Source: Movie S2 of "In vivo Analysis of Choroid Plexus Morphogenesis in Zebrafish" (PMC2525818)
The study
The authors use living zebrafish embryos of the enhancer-trap line SqET33-E20 ("Gateways") to study how the choroid plexus of the fourth ventricle develops, in normal embryos and in mutants affecting Notch or Hedgehog signalling.

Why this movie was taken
It is part of the basic description of normal development and covers the earliest period filmed, labelled 29-36 hpf (hours post fertilization). One anaesthetised Gateways embryo without a mutation in these pathways, in agarose at 28°C, pigment blocked with PTU. Single panel, greyscale: GFP, expressed in several sites along the dorsal neural tube, including the hindbrain roof where the choroid plexus forms. Detection was set for weak GFP, so bright signal can saturate. Yellow and pink outlines were drawn by the authors to follow chosen cells. Each frame is a 3D reconstruction of a confocal z-stack, every 15 min; printed clock 0 to 390 min. Dorsal view; related figure images have anterior towards bottom right, probably also here. No scale bar.

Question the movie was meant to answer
Where and when are GFP-positive cells seen in the roof of the fourth ventricle, and how do individual cells behave over time?

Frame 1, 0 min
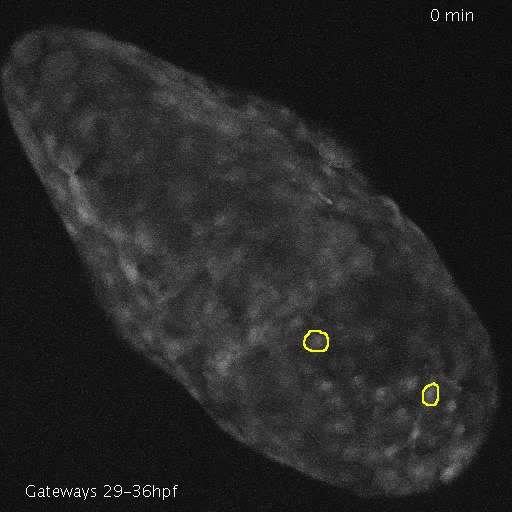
The system is the dorsal neural tube of a one-day-old zebrafish, in particular the hindbrain roof. In vertebrates this roof thins into a single-layered epithelium over the fluid-filled fourth ventricle, flanked by thicker neuroepithelium. Part of the roof becomes choroid plexus, an epithelium that makes cerebrospinal fluid and, through its tight junctions, forms a barrier between blood and that fluid. Other work indicates that Notch and Hedgehog signalling influence how this tissue forms. In Gateways embryos, GFP reports activity of the trapped enhancer, so it marks cells in a particular transcriptional state, not secretory function. The marker is also reported in the roof plate, the midbrain-hindbrain boundary and migratory microglia (PMC5770639), so position and behaviour are needed to identify a plexus cell. Following single cells can separate new reporter expression from movement or division of cells already labelled.

At about 29 hpf the reporter is weak but already on in a few cells. The two cells the authors outlined are faint, yet about twice as bright as their immediate surroundings, and no compact bright plexus is present. Small rounded cells, slightly brighter than the tissue, are scattered toward the probable anterior end, and a few elongated ones lie along one flank; their identities are uncertain. The outlined cells lie well apart, probably as separate early expressing cells, but one frame cannot show where they came from or whether they will move.

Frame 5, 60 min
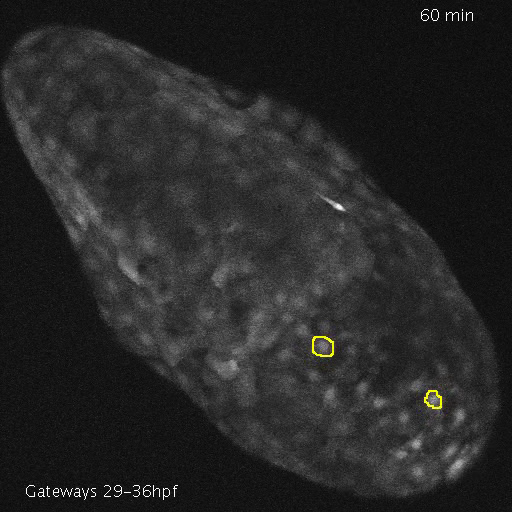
More cells in the dorsal hindbrain region are accumulating GFP, mostly where they already sit. Both outlined cells brighten gradually over the hour, stay single, and shift only slightly along with their neighbours, so their spacing barely changes. Around and between them, small rounded cells emerge from the diffuse background, and those toward the probable anterior end brighten most. This gradual rise in scattered cells fits the trapped enhancer switching on cell by cell, with each cell building up a stable protein, better than labelled cells spreading from one source. Cells rising into the imaged depth could add to it, and because the marker is active in several dorsal domains, not every bright cell need be a plexus cell.

One spindle-shaped cell or process on the flank behaves differently: it goes from a faint line to intense within 15 minutes, then persists. That is fast for new GFP synthesis and maturation, so it probably shifted into view; its identity is unknown.

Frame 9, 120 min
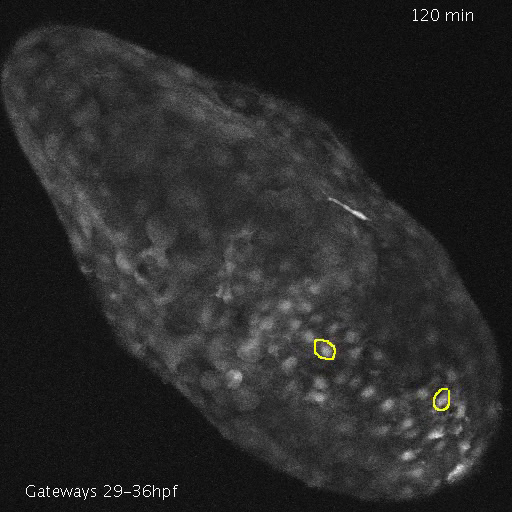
The reporter-expressing state now extends through a field of dorsal hindbrain cells, rather than a few scattered ones. Around the central tracked cell, faint patches resolve into many separate rounded cells that brighten over the hour, linking this group loosely with the brighter cells toward the probable anterior end. Most appear in place and keep their neighbours, which strengthens the case for cell-by-cell enhancer activation with accumulating GFP over migration from one source.

Both tracked cells remain single and roughly the same distance apart, so no overall gathering has begun. Nearby, two already visible cells draw closer, suggesting small local rearrangements; this pair is not evidence of division. Farther back, one irregular bright body becomes forked by 90 min and by 120 min has resolved into two adjacent parts, the outer one spiky. These are probably two overlapping cells moving apart, though a division cannot be excluded.

The spindle on the flank is dynamic: it shortens, then lengthens into a thin process while shifting slightly toward the probable anterior. It may be a motile cell or a changing cellular process, distinct from the rounded population.

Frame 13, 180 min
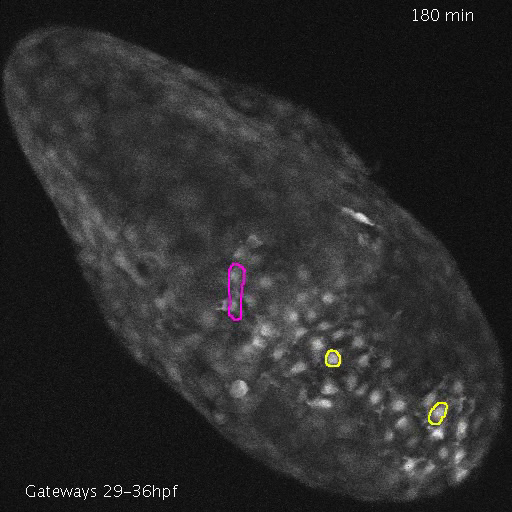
A second reporter-positive group now stands out behind the bright field, where the authors outline a faint, narrow group, possibly a short row. It lies to one side of the probable midline, from about a sixth to a third of the way out to the flank, so these may be early plexus cells of the hindbrain roof, though position alone cannot prove it. Weak signal was already there at 120 min, so the outline marks the authors' choice, not GFP onset. Two brighter spots inside it stay apart, with no clear gathering. The more lateral one is the rounder part of the body that came apart by 120 min; its spiky companion stays pressed against it outside the outline, extending a thin process, and may be a different cell type.

In the field ahead, cells keep accumulating GFP roughly in place, and some take on tapered outlines, probably from remodelling contacts or extending protrusions. Both tracked cells remain single. Their spacing narrows slightly, as the anterior one shifts relative to the general tissue drift, so arrangement is no longer quite fixed. The central cell ends rounder, so its earlier oval outline was not lasting elongation.

The flank spindle retracts to a compact body by 150 min, then partly re-extends with little net travel, favouring cycling protrusions over steady migration.

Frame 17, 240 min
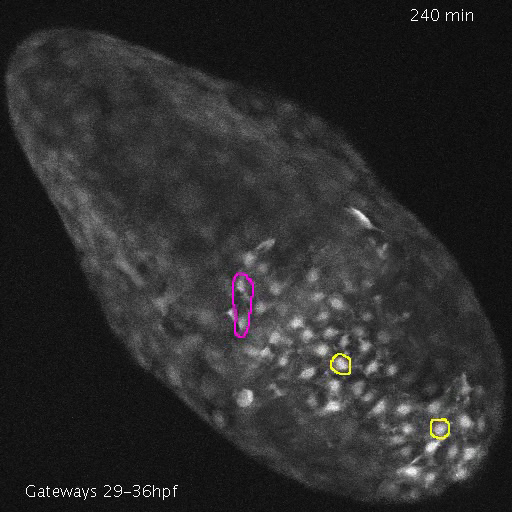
The hindbrain roof is still switching on the reporter in place, and the field now reaches back toward the posterior group. Cells between the two, faint at 180 min, become distinct without a stream of cells arriving. Within the outlined posterior group, two cells now stand out across a darker gap. Their spacing widens by roughly a quarter to a third by 210–225 min, then holds, so any early plexus cells here are not yet gathering. The widening could reflect tissue stretch or real separation; no division is visible.

The tracked cells brighten but stay single. Their spacing dips at 210 min and recovers, so the narrowing seen earlier has not continued. The anterior one rounds up and shifts sideways by about one and a half cell widths. The cell directly beside it goes along, while others around it barely move or drift the other way, so this looks like a small group slipping past its neighbours rather than lone migration or movement of the whole tissue.

Cell shape is more active than position elsewhere. One cell between the tracked pair bends, then tapers; another beside the central cell turns triangular, then flattens again, and a cell behind the outlined group elongates. Contact remodelling or protrusion is likely. The flank spindle swings forward until 210 min and back again, cycling its processes with little net travel.

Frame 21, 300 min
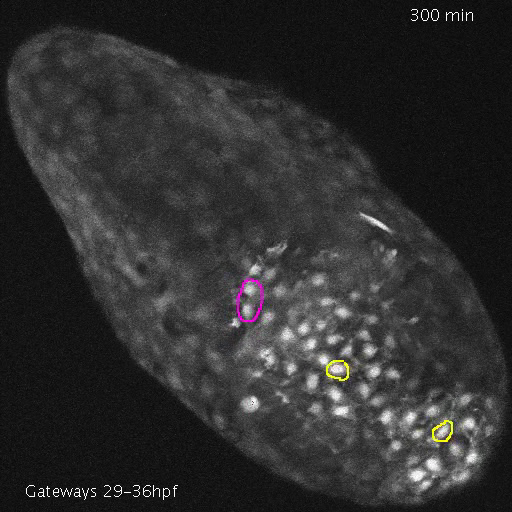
Cells at the back of the roof field have begun to gather. The two cells in the outlined posterior group, whose spacing had held since 210 min, draw together step by step until it has shrunk by about two fifths. The one farther from the probable midline does most of the moving, toward the midline and against the drift of its neighbours, so tissue deformation alone is unlikely to explain it. Its spiky companion does not follow and drifts with the surrounding tissue. Active rearrangement between contacts, or a pull from cells in between, probably brings the pair together. Both brighten as they approach, so reporter expression precedes this movement. If these are plexus precursors, this could be early assembly toward the midline, but one pair cannot establish that.

The field ahead mostly keeps its pattern while accumulating GFP. The two singly tracked cells stay single and well apart: the central one becomes oval and slips sideways toward a neighbour, while the anterior one tapers. Convergence is therefore local, not field-wide. The flank spindle shortens and re-extends, as before.

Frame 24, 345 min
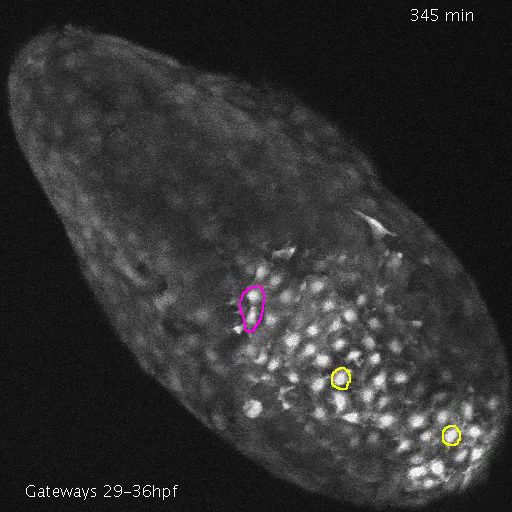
The posterior pair has stopped approaching but kept most of what it gained. The two cells close a little further by 315 min, to about half their 240-min spacing, then ease slightly apart and travel with their neighbours, so the gathering was probably a short step rather than continuous convergence. Between 330 and 345 min, the cell farther from the probable midline stretches along the axis of the pair, with no division visible. It may be remodelling contacts or extending a protrusion; plexus identity remains unproven.

Ahead of them, cells change shape and partners more than they travel. The central tracked cell separates from the neighbour it had approached and then holds, so that approach has reversed. Both tracked cells round up by 345 min but remain single. Rounding can precede mitosis, but both have rounded before without dividing.

Nearby, one cell sharpens into a wedge and another becomes branched; its type is unknown. The flank spindle shortens, then extends thin processes from a broader body, again with little net travel.

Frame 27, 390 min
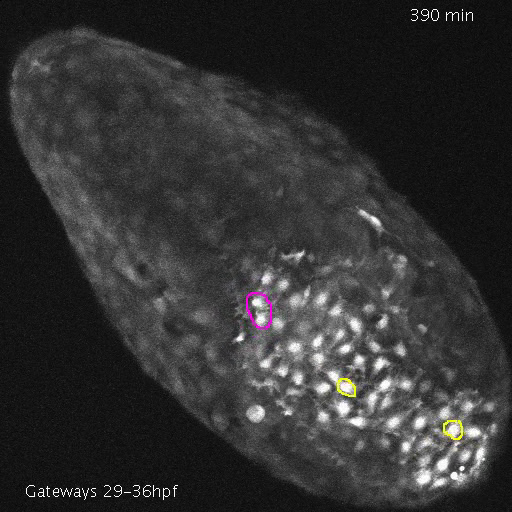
Posterior roof cells are rearranging in small steps, not by steady convergence. The outlined pair holds its spacing until 375 min, then swivels and closes slightly by 390 min, while the cell that had stretched rounds up again. Its elongation was therefore temporary, consistent with contact remodelling. This last step only restores the closest spacing already reached at 315 min, so the pair has made no net approach since then.

The central tracked cell renews an earlier contact: the neighbour that it met at 300 min and then left comes back, lengthens toward it by 375 min, and both end aligned almost end to end. They can be followed as two cells, so this is not division, and the tracked cell's rounding at 345 min did not lead to mitosis. The return suggests that roof cells repeatedly make and loosen contacts with the same partners. The anterior tracked cell also stays single, and the two tracked cells end modestly closer.

More cells in the field now look tapered, probably from protrusion or contact remodelling. By about 36 hpf, reporter-positive cells are widespread, but no compact plexus has formed; the closest approaches are between local partners.

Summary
The thin roof of the fourth ventricle, part of which becomes choroid plexus, is built from dorsal hindbrain cells. In this embryo, GFP reports that cells have switched on the trapped enhancer; it does not report secretion or barrier function. At 0 min a few cells are faintly labelled. By 60–120 min signal rises in scattered rounded cells, mostly where they already sit, and by 180–240 min the labelled field reaches back toward a posterior group. This favours cell-by-cell activation over spread from one source. The whole tissue also drifts about three cell widths toward the probable anterior, so cells entering the imaged depth may contribute. Cells keep brightening to 390 min, while many change shape and some acquire processes.

The two singly tracked cells never visibly divide and end only about 6% closer. The outlined posterior pair first widens (180–225 min), then halves its spacing between 240 and 315 min, eases apart slightly, and is back at that closest spacing by 390 min. By about 36 hpf the roof holds a dispersed cell field without a compact plexus. This is probably an early tela choroidea: other work describes Gateways cells as initially spread along the dorsal midline and coalescing only at 48–72 hpf (PMC2528000).

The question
The movie answers this partly. GFP-positive cells are sparse and faint at 0 min, distinct across the central and probable anterior dorsal hindbrain by 120 min, and present farther back by 180–240 min. They are dense by 390 min. Individual behaviour is clear for the outlined cells: the single ones brighten while roughly keeping their relative places (0–390 min), though the central one twice draws close to the same neighbour (300 and 390 min). The posterior pair approaches locally (240–315 min) and then makes no net gain, lying side by side at 390 min.

The projection cannot securely separate roof cells from other GFP-positive dorsal cells, and no outlined cell is followed into a formed plexus. Onset times also depend on detection sensitivity, and one embryo cannot show typical timing.

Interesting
1. One large round cell beside the field, about one and a half times as wide as a roof cell, is already visible as an irregular bright body by 15 min. It is smooth and round by about 120 min and then stays isolated to 390 min. It drifts with the tissue and brightens gradually like the roof cells, which argues against a dying cell. I am confident it persists, but not of its identity. Membrane and nuclear labels, with a cell-death dye, would help.

2. Branched cells appear at the posterior and lateral field edges, clearly by 390 min, and one spiky cell sits against the posterior pair from about 120 to 285 min without following its approach. The flank spindle repeatedly retracts and extends, with net travel no greater than the tissue drift. Gateways GFP is also reported in migratory microglia (PMC5770639), so some may be microglial precursors; labelled neurons, neural crest or exploratory roof cells remain possible. The shape changes are clear; their identity is a guess. Faster imaging with lineage reporters would distinguish these.

3. The posterior pair's farther cell moves toward the midline against its neighbours' drift from 240 to 300 min, suggesting active local convergence. My confidence is moderate, because depth is lost and this is one pair. Photoconverting such cells, following them to the plexus stage, and cutting between them or inhibiting myosin would test fate and pulling.

